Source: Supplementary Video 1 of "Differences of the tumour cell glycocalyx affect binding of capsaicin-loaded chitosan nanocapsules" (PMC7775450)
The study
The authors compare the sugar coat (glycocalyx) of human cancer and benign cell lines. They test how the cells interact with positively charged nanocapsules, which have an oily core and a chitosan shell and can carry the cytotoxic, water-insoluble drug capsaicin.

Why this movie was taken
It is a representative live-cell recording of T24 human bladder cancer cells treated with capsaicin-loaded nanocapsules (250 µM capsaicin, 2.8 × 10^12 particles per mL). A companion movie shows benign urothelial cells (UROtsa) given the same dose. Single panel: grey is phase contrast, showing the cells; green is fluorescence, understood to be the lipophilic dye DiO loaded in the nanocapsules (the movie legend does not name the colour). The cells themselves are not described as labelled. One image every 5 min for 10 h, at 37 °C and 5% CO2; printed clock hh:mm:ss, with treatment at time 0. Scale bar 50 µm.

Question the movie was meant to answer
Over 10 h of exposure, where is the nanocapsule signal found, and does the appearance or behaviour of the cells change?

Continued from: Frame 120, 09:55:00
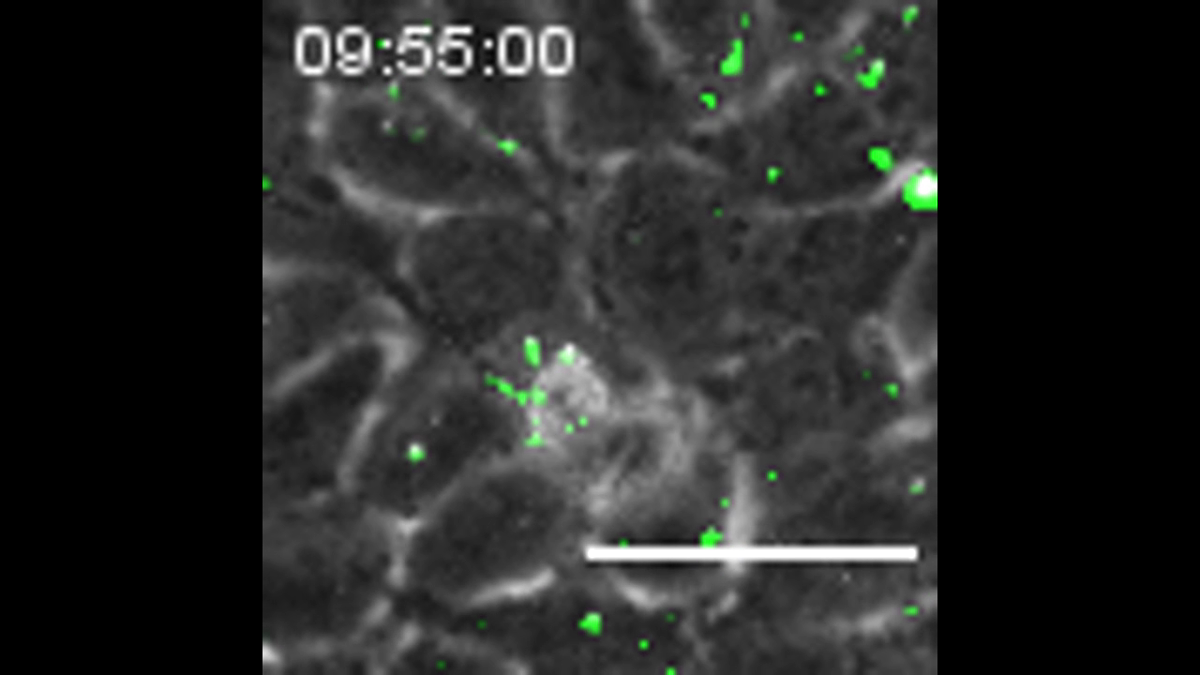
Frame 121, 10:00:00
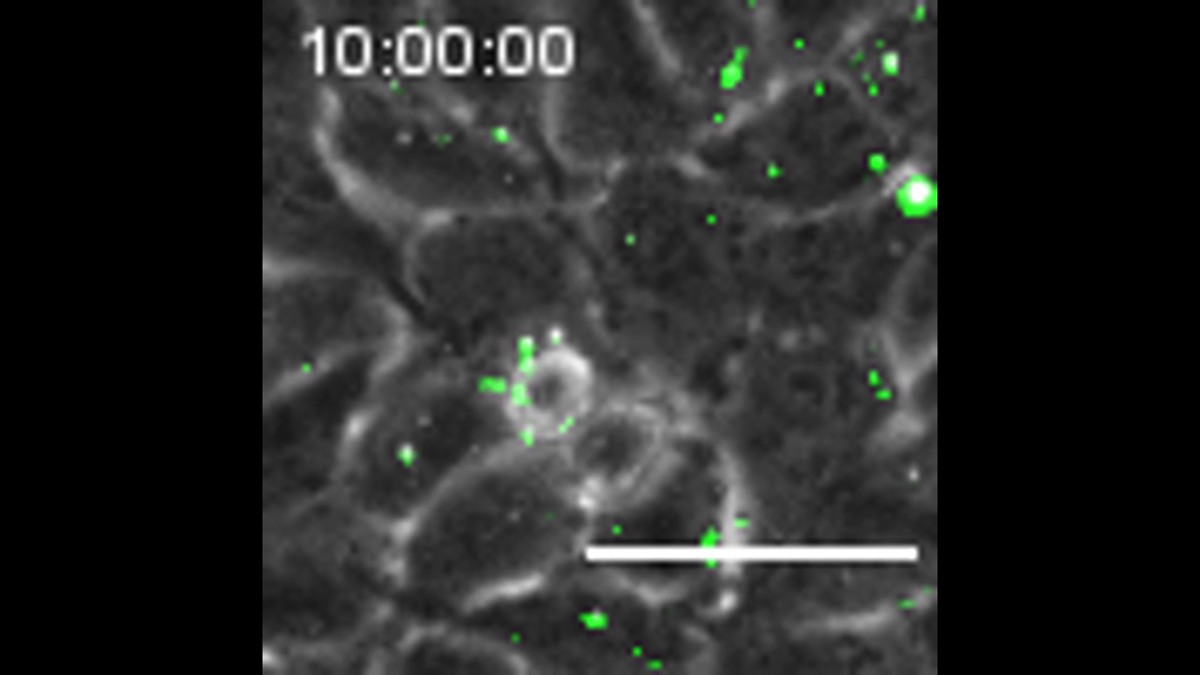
The compact daughter of the sixth division settles from a granular, uneven body into a smoother ring about 13 µm across with a dark centre. As its rough phases come and go within minutes, they are more likely transient cortical activity after cytokinesis than sustained blebbing. The dark centre may be the reforming nucleus under a domed cell, though a small focus change would look similar. Its sister gains a rounder inner contour inside faint, concentric margins, probably a raised cell body with lamellae spreading around it.

Several DiO puncta keep their places on the compact daughter's rim as it shifts slightly, so these probably belong to it, on its surface or just under the membrane. The line reaching toward the left neighbour shortens to a separate deposit outside the rim, as if a fibre retracted or its cargo gathered.

The large cluster stays at its junction. After ten hours, capsules remain as discrete cell-associated deposits with uptake unproven, and this field shows repeated division and re-adhesion without overt death; slower or sublethal toxicity cannot be judged.

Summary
T24 cells form an adherent sheet in which actomyosin tension, lamellipodia and adhesions continually rebalance. Positive chitosan capsules probably bind the negative glycocalyx, after which endocytosis may follow, though neither step is resolved here. For the first 80 minutes, cells close crevices and remodel borders without detectable DiO. A punctum can be followed near the right-hand cells from 01:25 to 01:55, another from 02:15, and several cells carry signal from about 02:40. Puncta gather into a large cluster by 03:40. The number of separate deposits roughly doubles between 04:15 and 06:45 and reaches nearly 40 by 10:00.

Meanwhile six cells divide, with daughters visible by about 01:30, 02:20, 03:05, 04:40, 06:20 and 09:30. Those whose rounding was seen stay round for roughly 30 to 50 minutes; the first, already round at treatment, took at least 80. All satisfied the spindle checkpoint. Several daughters then flatten into the sheet, often at different speeds from their sisters. DiO deposits move with sliding cells, borders and mitotic rims. By 10:00 the sheet remains attached, with no overt death.

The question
The movie answers this partly. DiO goes from undetectable (00:00) to sparse (01:55), then to discrete puncta and clusters within cell outlines, along borders and on the rims of rounded cells (03:55, 06:45, 10:00). The late start is probably not the start of binding: in a companion movie at twice the particle dose, puncta outline T24 margins within two minutes, so weak or dispersed signal is likely below what is displayed here. Association with cells is clear; uptake is not, because these overlays cannot separate the upper surface from endosomes, and DiO does not report capsaicin itself. The benign-cell companion also gains discrete deposits, first seen at about 02:30 and fewer by 10:00, but one field each, with unknown display scaling, cannot establish a difference in affinity.

Cells change shape repeatedly, but the marked rounding that could be followed to an outcome ended in division (01:55, 06:45, 09:30). I saw no sustained blebbing, mass detachment or death. In other work on T24 cells, free capsaicin at 300 µM reduced viability when measured at 48 h [PMC6272872], so ten hours may be too short. One field without an untreated control cannot exclude slower growth, sublethal damage or later toxicity.

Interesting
Capsule cargo stays near the periphery of mitotic cells and is shared unequally (06:45, 10:00). Division could therefore create daughters with different drug doses. I am moderately sure of the uneven signal but unsure about its membrane position. Confocal imaging with a membrane marker and a quencher of extracellular DiO, tracking both daughters, would test this.

One large cluster with a phase-bright core persists for about six hours, mostly at cell borders (03:55, 06:45, 10:00). Surface aggregation, junctional trapping or fused endosomes could explain it. Persistence is fairly certain, location is not. Z-stacks with LAMP1 and E- or N-cadherin markers, or correlative electron microscopy, would distinguish these.

Sister cells often re-spread at different rates, and the first division's lagging sister took about two hours to flatten. Crowding, perching or unequal adhesion inheritance is possible; a capsule effect is only a guess. Comparing spreading times with DiO load in untreated, empty-capsule and capsaicin-capsule cultures at matched density would test it.

